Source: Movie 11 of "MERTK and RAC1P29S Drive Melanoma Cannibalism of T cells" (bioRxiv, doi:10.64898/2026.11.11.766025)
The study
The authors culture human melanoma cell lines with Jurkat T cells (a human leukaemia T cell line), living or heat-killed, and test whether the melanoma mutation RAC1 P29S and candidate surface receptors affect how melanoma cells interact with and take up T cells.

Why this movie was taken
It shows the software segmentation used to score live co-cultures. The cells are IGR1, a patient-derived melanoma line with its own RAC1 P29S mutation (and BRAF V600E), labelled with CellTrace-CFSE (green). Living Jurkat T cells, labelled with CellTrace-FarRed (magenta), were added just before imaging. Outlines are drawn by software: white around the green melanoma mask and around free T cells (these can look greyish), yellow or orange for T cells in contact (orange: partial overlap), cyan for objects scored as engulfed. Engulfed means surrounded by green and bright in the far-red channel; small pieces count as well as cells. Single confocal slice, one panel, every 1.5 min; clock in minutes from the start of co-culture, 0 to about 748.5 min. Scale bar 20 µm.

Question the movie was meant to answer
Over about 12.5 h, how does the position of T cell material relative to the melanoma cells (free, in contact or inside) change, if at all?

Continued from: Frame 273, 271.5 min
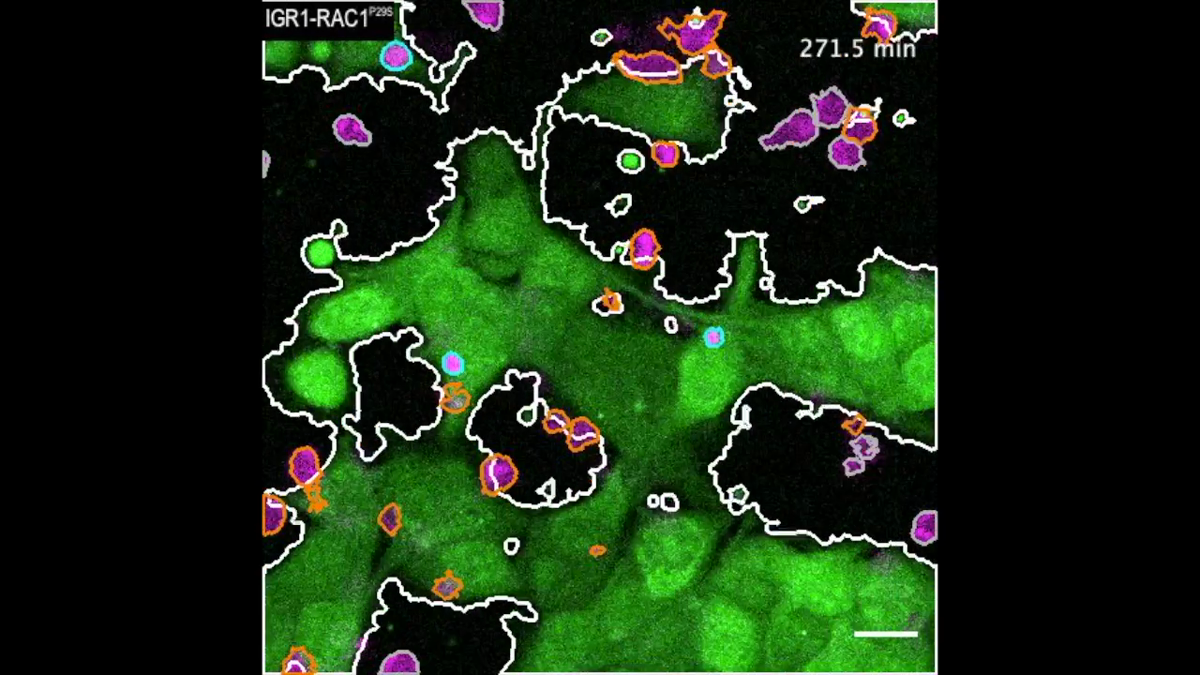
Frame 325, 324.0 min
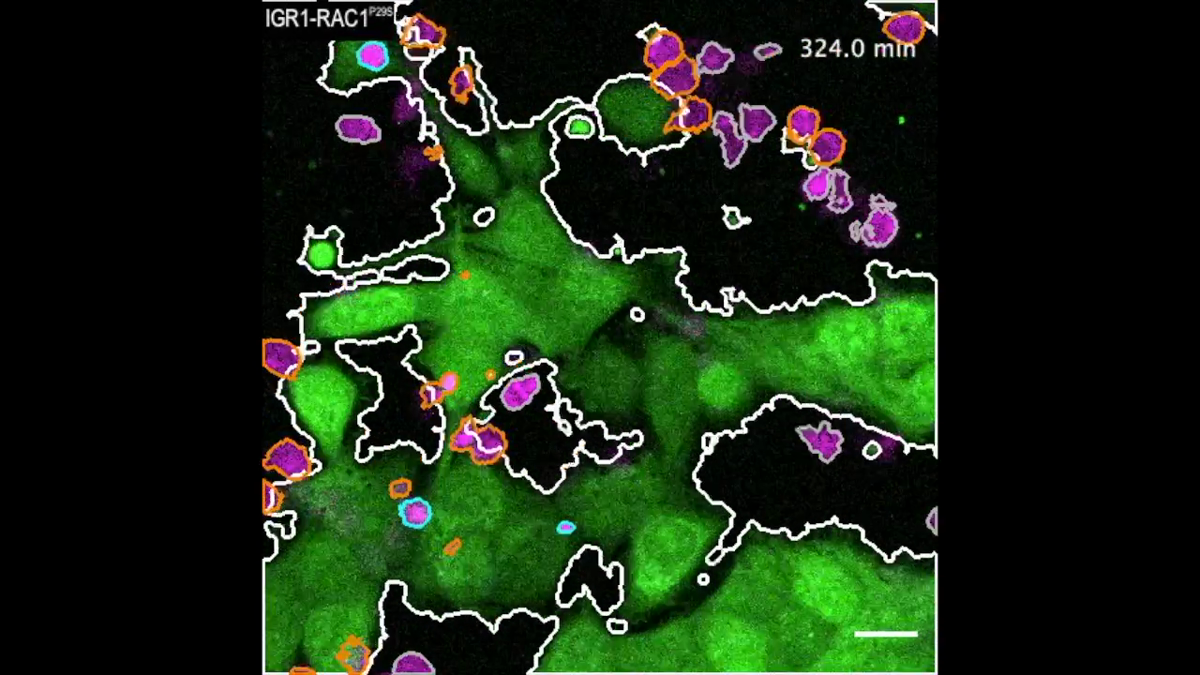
Melanoma retention proves hard to confirm as bodies leave the slice and others crawl through it. The right-central T cell body stays compact and CFSE-ringed through 307.5 min, about 240 min after it moved inward, then disappears by 315 min. Since the neighbouring bright melanoma cell body also shrinks in this slice, a depth shift is likelier than digestion or release. The margin body reverts to partial overlap by 315 min, beside the crescent gap again.

Its dimmer companion brightens within the narrow melanoma bridge and scores as engulfed from 288 to 321 min, then reaches the central gap's border as partial overlap. It may have crawled over, under or through the bridge. A larger T cell body appears in the lower sheet at 318 min already scored as engulfed, and moves about 11 µm along the seam between melanoma cells by 324 min. At nearly 2 µm/min it is probably a migrating T cell above, below or between them.

The upper-left body remains engulfed throughout, now the best-supported case. A small FarRed piece, probably a T cell fragment, persists in the lower sheet and scores as engulfed on and off from 300 min, steadily from 315 min. Meanwhile melanoma arms reconnect the upper cells, and the right-hand spike retracts by 307.5 min.

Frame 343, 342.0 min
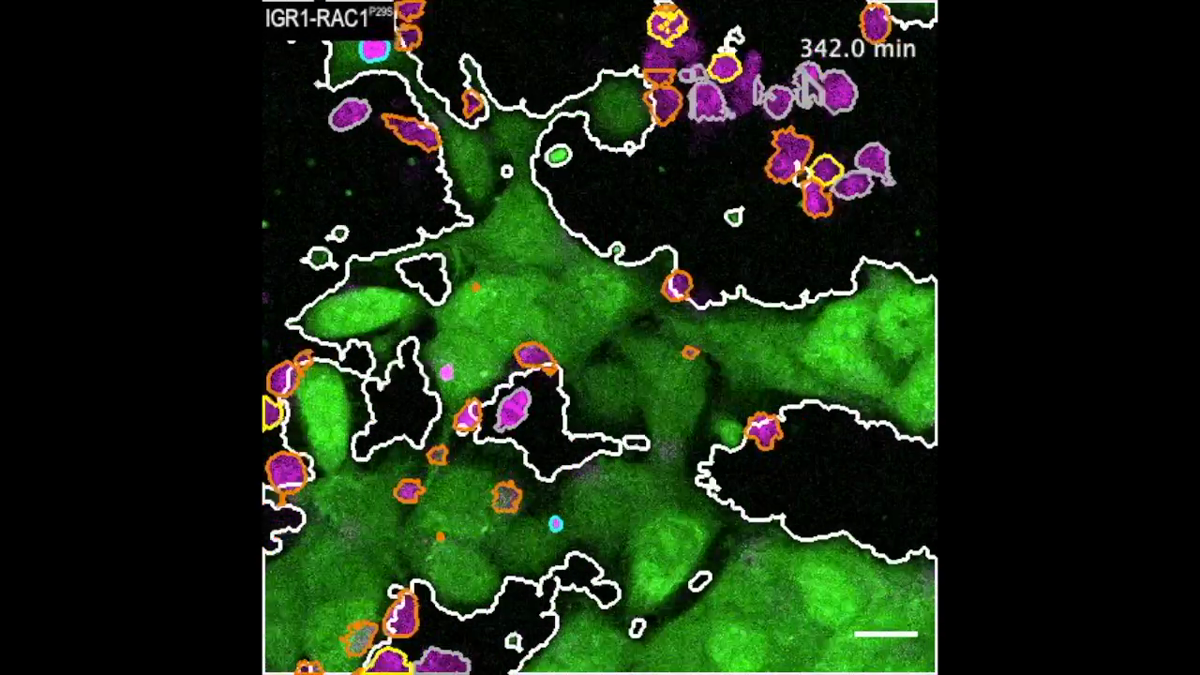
Melanoma cells keep a few T cell bodies while living T cells keep crawling among them. The upper-left body keeps its engulfed score throughout, and the small piece in the lower sheet keeps it in most frames, shifting only about 3 µm. The margin body scores as engulfed again at 327 and 331.5–339 min as dimmer FarRed material beside it fades, and stays a compact, CFSE-surrounded spot at 342 min, even without an outline. The larger body in the lower sheet flips between partial overlap and engulfed while moving another 11 µm or so along the CFSE-poor seam toward the crescent gap. Its steady travel between two melanoma cells looks like T cell migration, so its engulfed score probably does not mark uptake. The right-central body has not clearly returned.

Outside, a T cell crosses the right-hand gap at roughly 1 µm/min, a plausible crawling speed, and meets the melanoma margin by 342 min. Those in the open gap stay clustered around CFSE-positive fragments. The spread melanoma cell beside them draws in and is nearly spherical by 330 min, perhaps rounding for division. Melanoma also withdraws near the lower gap, joining it to the small pocket by 339 min.

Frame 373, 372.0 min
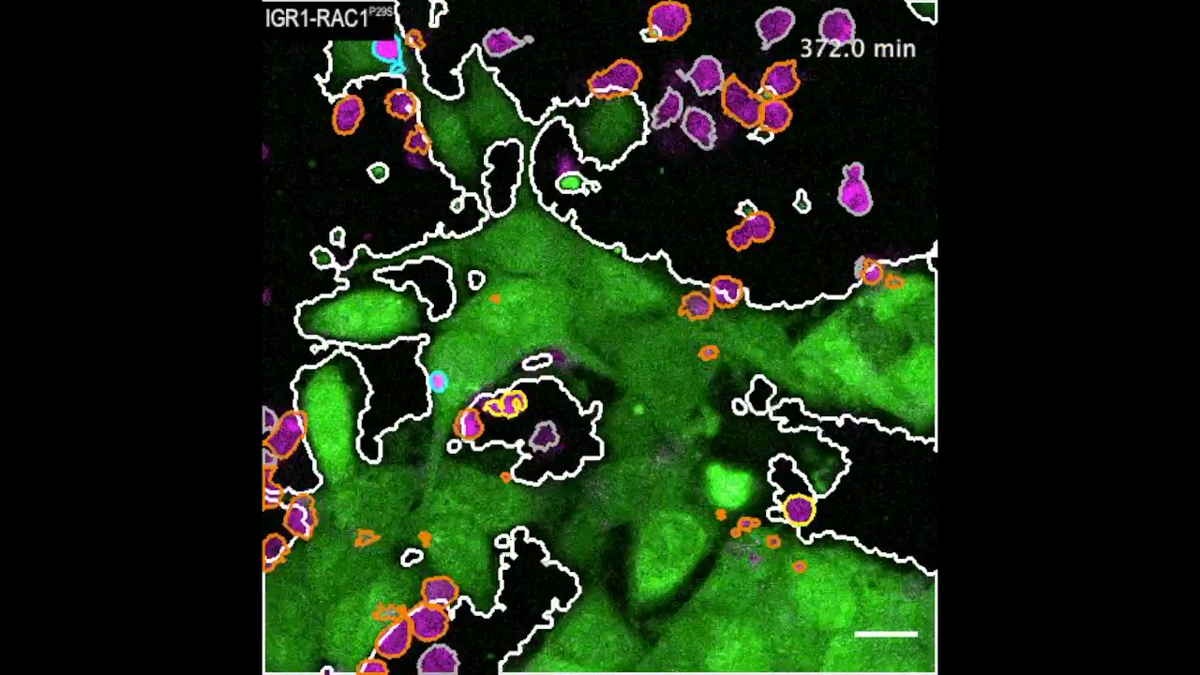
Melanoma retention still rests on a few bodies, while other T cells repeatedly touch and leave. The upper-left body stays engulfed, although by 372 min it lies against its cell's edge. The margin body also remains compact and mostly scores as engulfed, but the crescent gap now borders it, so one slice cannot prove closure. The lower-sheet piece loses its score after 342 min, weakening that case, and the larger body crawling along the seam comes close to the crescent gap by about 350 min before it dims. A small FarRed piece in the upper sheet scores as engulfed on and off from 343.5 to 357 min, and stays visible to 372 min. It first scores about 4 µm from where the right-central body vanished, so it may be a different section, or a fragment, of that body.

Two T cells reach the upper margin by 367.5 min; at 372 min one lies just inside it, dimmer and overlapped by CFSE, consistent with early wrapping or crawling over the sheet.

Melanoma cells also remodel. The rounded upper cell stays spherical to 369 min and elongates at 372 min, as expected of a cell nearing division. An opening between the upper cells widens steadily, while a dim protrusion, probably actin-driven lamella, partly fills the right-hand gap from 361.5 min, beside scattered FarRed pieces that may be T cell fragments. A CFSE-bright rounded body appears nearby by 367.5 min, perhaps from another plane.

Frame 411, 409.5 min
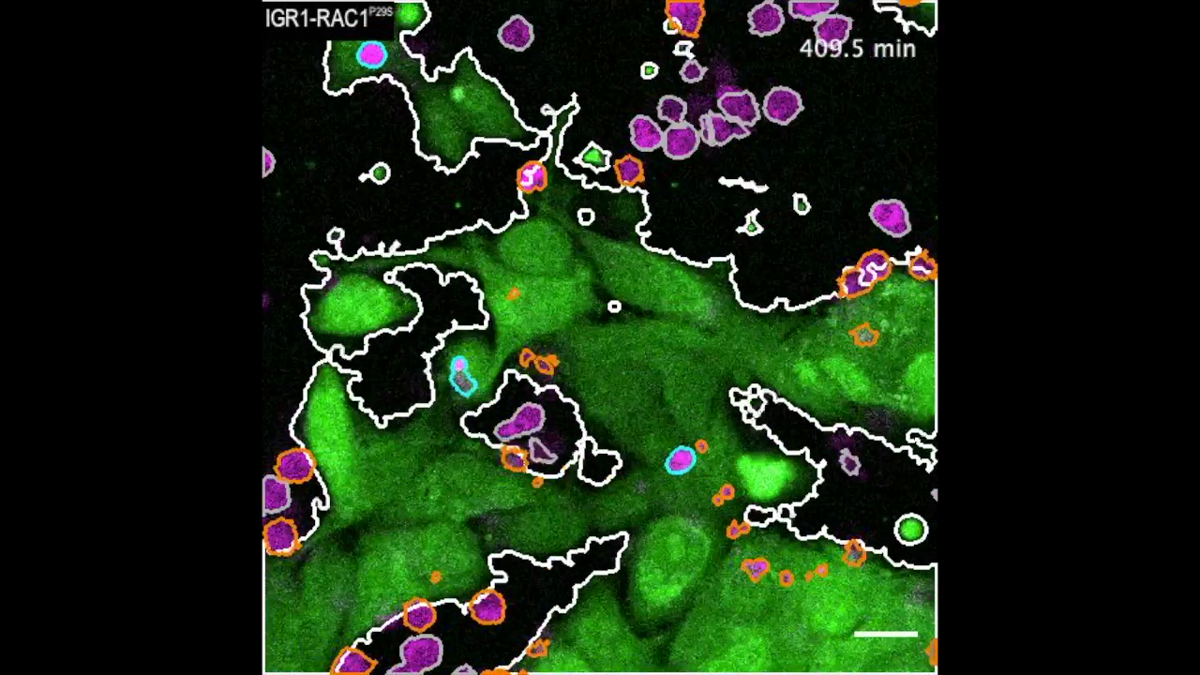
A melanoma cell divides while the sheet still holds its two best-supported T cell bodies. The rounded upper cell pinches across its middle at 373.5 min and has become two round daughters by 378 min, which settle against the upper sheet by 391.5 min. T cells sit on the dividing cell and its daughters, so contact does not prevent cytokinesis, and most have detached by 397 min.

The upper-left body ends rounder and away from its cell's edge, with CFSE all round it, strengthening that case. The margin body persists, and a dimmer body beneath it, visible from 378 min, also scores as engulfed by 403.5 min. Farther down the right-central sheet, FarRed material appears at 396 min and becomes a bright, CFSE-ringed, engulfed-scored body by 403.5 min. It lies about 40 µm from where the earlier right-central body was lost, so it is more likely a different T cell rising into the slice or condensing.

The T cell I suggested might be undergoing wrapping at the upper margin shrinks and fades, more likely by leaving the plane. Another T cell crosses the open gap between 378 and 384 min and stays against the right-hand margin. The dim lamella withdraws from the right-hand gap by 378 min.

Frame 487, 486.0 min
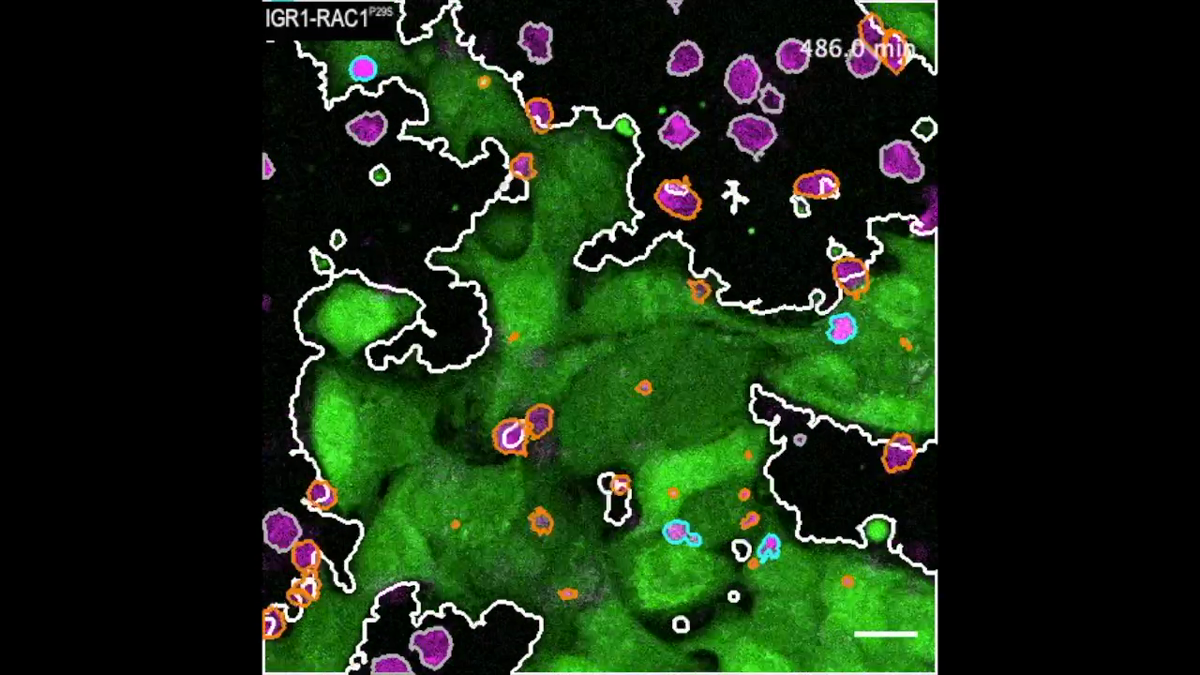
Melanoma cells now hold a new, well-supported T cell body, while an older case weakens. In the upper-right sheet, FarRed material already dim beneath the margin at 409.5 min brightens, scores as engulfed by 435 min and keeps its CFSE ring to 486 min, shifting only a few micrometres. Since T cells at the adjacent margin remain outside, this is probably earlier material rising into the slice or condensing. The upper-left body persists throughout. The new right-central body drifts about 24 µm, consistent with carriage inside a moving cell, and gains a small satellite by 438 min, perhaps a fragment. It dims to partial overlap between about 468 and 483 min as a CFSE-bright melanoma cell slides across it, then regains its score. The margin body shrinks and is lost after about 462 min, so depth shift or breakdown is possible.

A cluster of small FarRed pieces in the lower-right melanoma cell, already visible at 409.5 min, scores as engulfed in most frames from 440 min, suggesting retained T cell fragments. In the lower sheet, a dim FarRed body travels about 13 µm from 474 to 486 min, close to T cell crawling speed.

Melanoma cells close the central gap by 471 min, leaving two T cells in partial overlap at a CFSE-poor junction, more like trapping than uptake. Above, melanoma spreads up to rejoin the upper cells, while clustered T cells disperse after 447 min.

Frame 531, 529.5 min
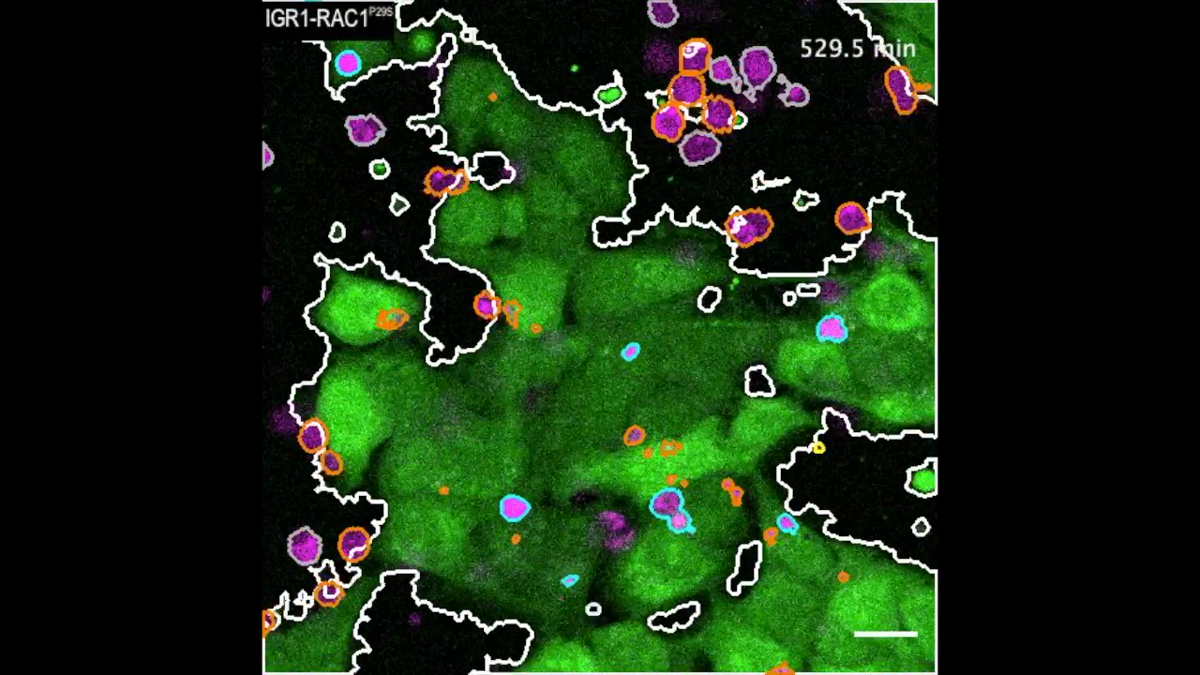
A T cell body that was moving through the lower-left sheet becomes bright and then slows down. Dim and still travelling at 486 min, it brightens and scores as engulfed by 487.5 min, shifts about 5 µm more by 489 min, then moves only a few micrometres to 529.5 min as a smooth, CFSE-ringed body. That fits a migrating T cell rising into the slice, or being halted and condensing; no wrapping is seen. The upper-left and upper-right bodies persist, the latter's retention now over 90 min. A small piece in the central sheet keeps its engulfed score from 487.5 min, and the lower-right fragments mostly keep theirs, so pieces may be retained too. The right-central body flickers, then keeps its score from about 510 min, and a larger, dimmer body joins it by 523.5 min.

Melanoma cells keep proliferating in the co-culture: in the upper sheet, a rounded cell comes into view by 513 min, elongates, and shows a straight boundary between two halves by 525 min, most likely a division.

Other T cells pass through without lasting capture. One appears just inside the upper-right margin at 523.5 min, then blurs. The two at the central junction fade as CFSE fills it, and another enters the closing gap below, where a CFSE-poor pocket suggests trapping. In the open gap, free T cells regroup around CFSE-positive fragments, so their partial-overlap scores are not uptake.

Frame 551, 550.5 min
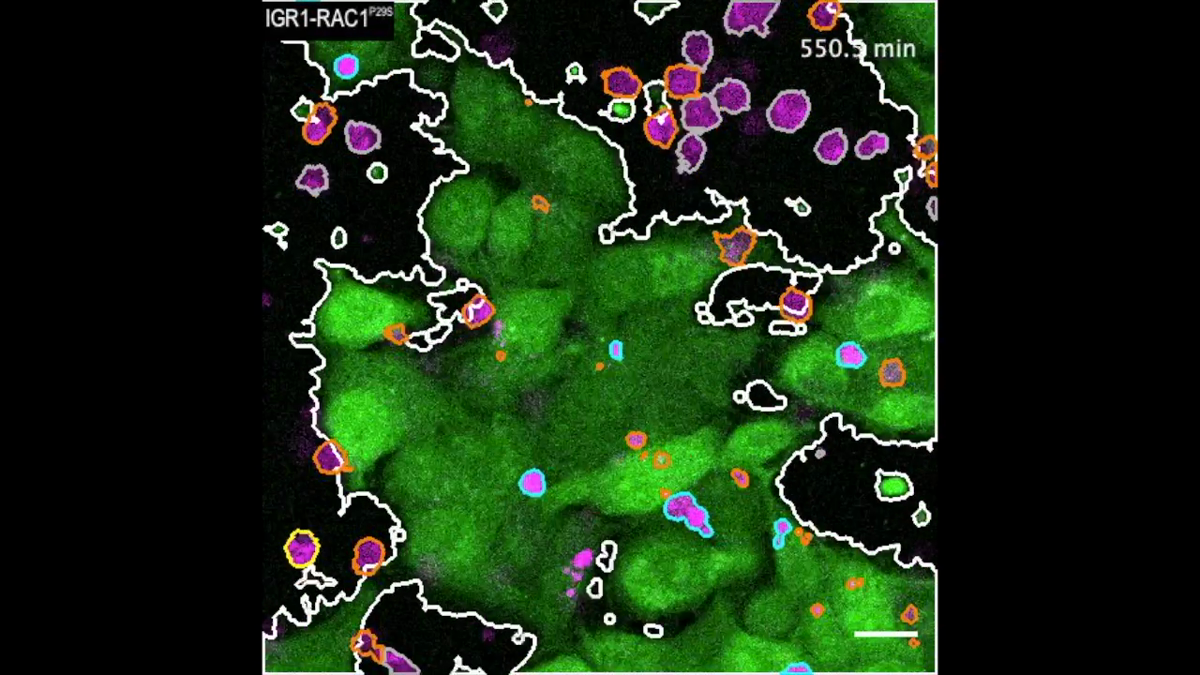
Melanoma cells keep several T cell bodies while closing gaps around others. The upper-left body barely moves, whereas the upper-right and lower-left bodies each drift steadily about 10 µm with their CFSE rings intact, as expected of carriage inside moving cells. The right-central body and its dimmer companion stay together and remain scored as engulfed.

In the closing lower gap, the diffuse T cell body disappears by 540 min; bright small pieces nearby score as engulfed at 544.5–547.5 min, but lie in a CFSE-poor area without that score at 550.5 min. They may be T cell fragments, though a depth shift could reveal separate material.

Melanoma spreads across the crescent gap, leaving its T cell in a narrow slit. Its engulfed score at 544.5–547.5 min reverts, suggesting trapping. At the upper margin, one T cell detaches by 535.5 min as the sheet advances. Below, FarRed haze sharpens and moves about 12 µm to a CFSE-poor pocket, probably a T cell crawling above, below or between melanoma cells.

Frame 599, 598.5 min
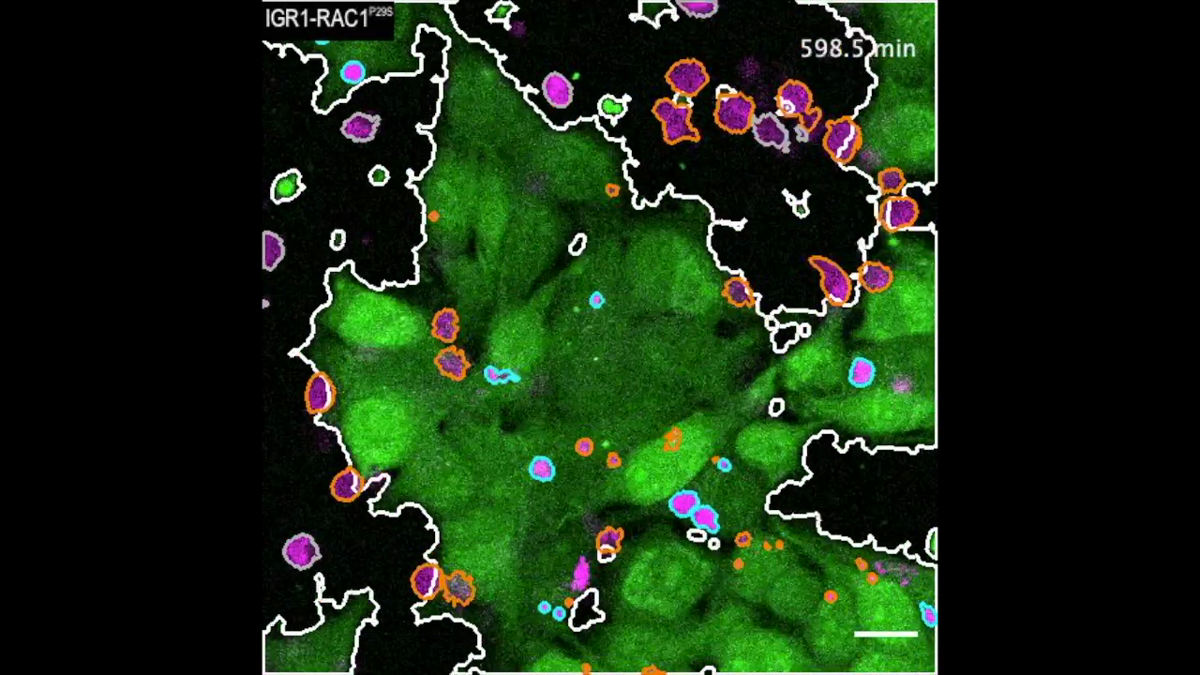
Melanoma cells keep the four best-supported T cell bodies while wrapping others at closing junctions without clear uptake. The upper-left and upper-right bodies score as engulfed throughout. The lower-left body does too, apart from a brief partial overlap at 582 min, and both bodies of the right-central pair persist. A small central piece, probably a T cell fragment, keeps its score while moving about 16 µm through the sheet, consistent with carriage.

In the crescent slit, CFSE closes around two T cells. Both score as engulfed at 574.5 min, but both are partial overlap by 598.5 min, so trapping between cells, or overlap above or below, remains likelier. The bright pieces at the lower gap switch their score on and off from frame to frame while staying in place, so their uptake is undecided.

Trapping is reversible: between 582 and 589.5 min, the melanoma bridge beneath the open gap retracts, reopening the pocket where a T cell lay. Nearby T cells stretch and round up again along the right-hand margin, and others from the open gap gather there, suggesting active crawling and adhesion.

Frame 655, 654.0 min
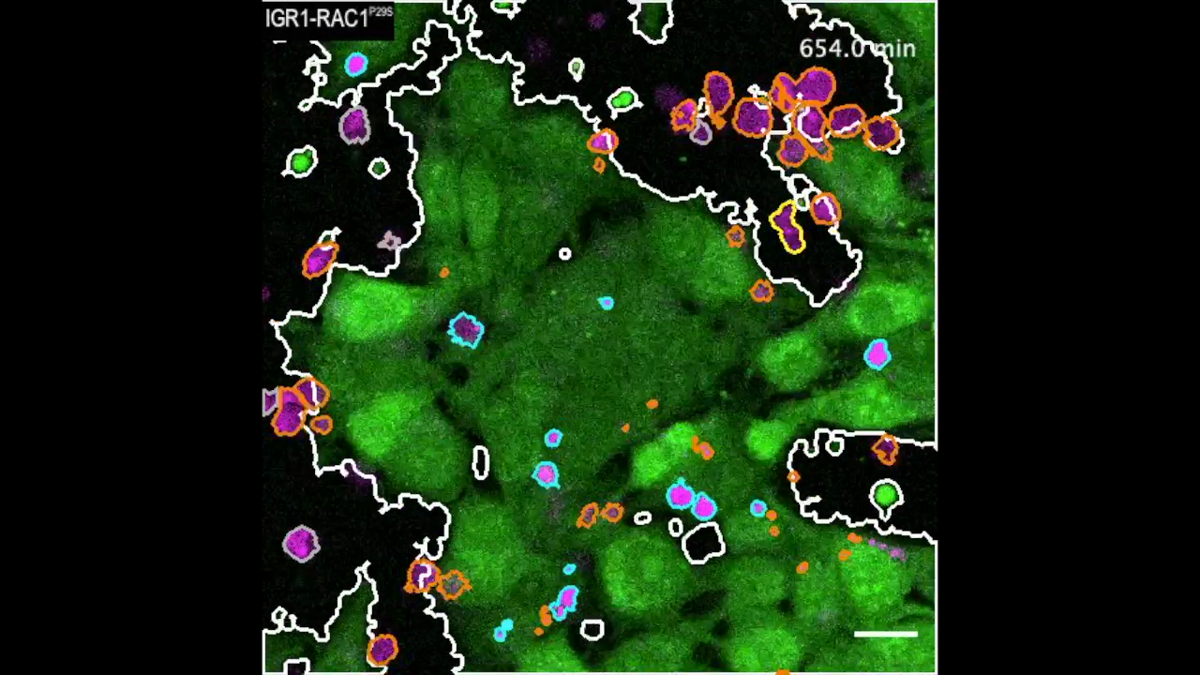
Melanoma cells advance around T cell contacts while keeping the five main retained bodies. The upper-left, upper-right and lower-left bodies and the right-central pair score as engulfed in nearly every frame. The upper-right body ends about 7 µm away with its CFSE ring intact, supporting carriage.

The right-hand sheet pushes roughly 30 µm into the open gap, mostly between 616.5 and 636 min, probably by actin-driven lamellar spreading. Its dim front reaches the clustered T cells, but their scores rise only to partial overlap, so covering or undercutting them is not yet uptake. By 654 min a T cell stretches with a narrow waist into the remaining pocket, suggesting crawling through a tight space.

In the crescent slit, CFSE fills in around one T cell, which scores as engulfed on and off from 619.5 min and still does at 654 min; closure remains unproven. As the lower gap shrinks, the bright FarRed pieces there lose their score for several minutes around 630 min and regain it by 642 min. Fragment uptake is plausible, but so unsteady a score cannot establish it.

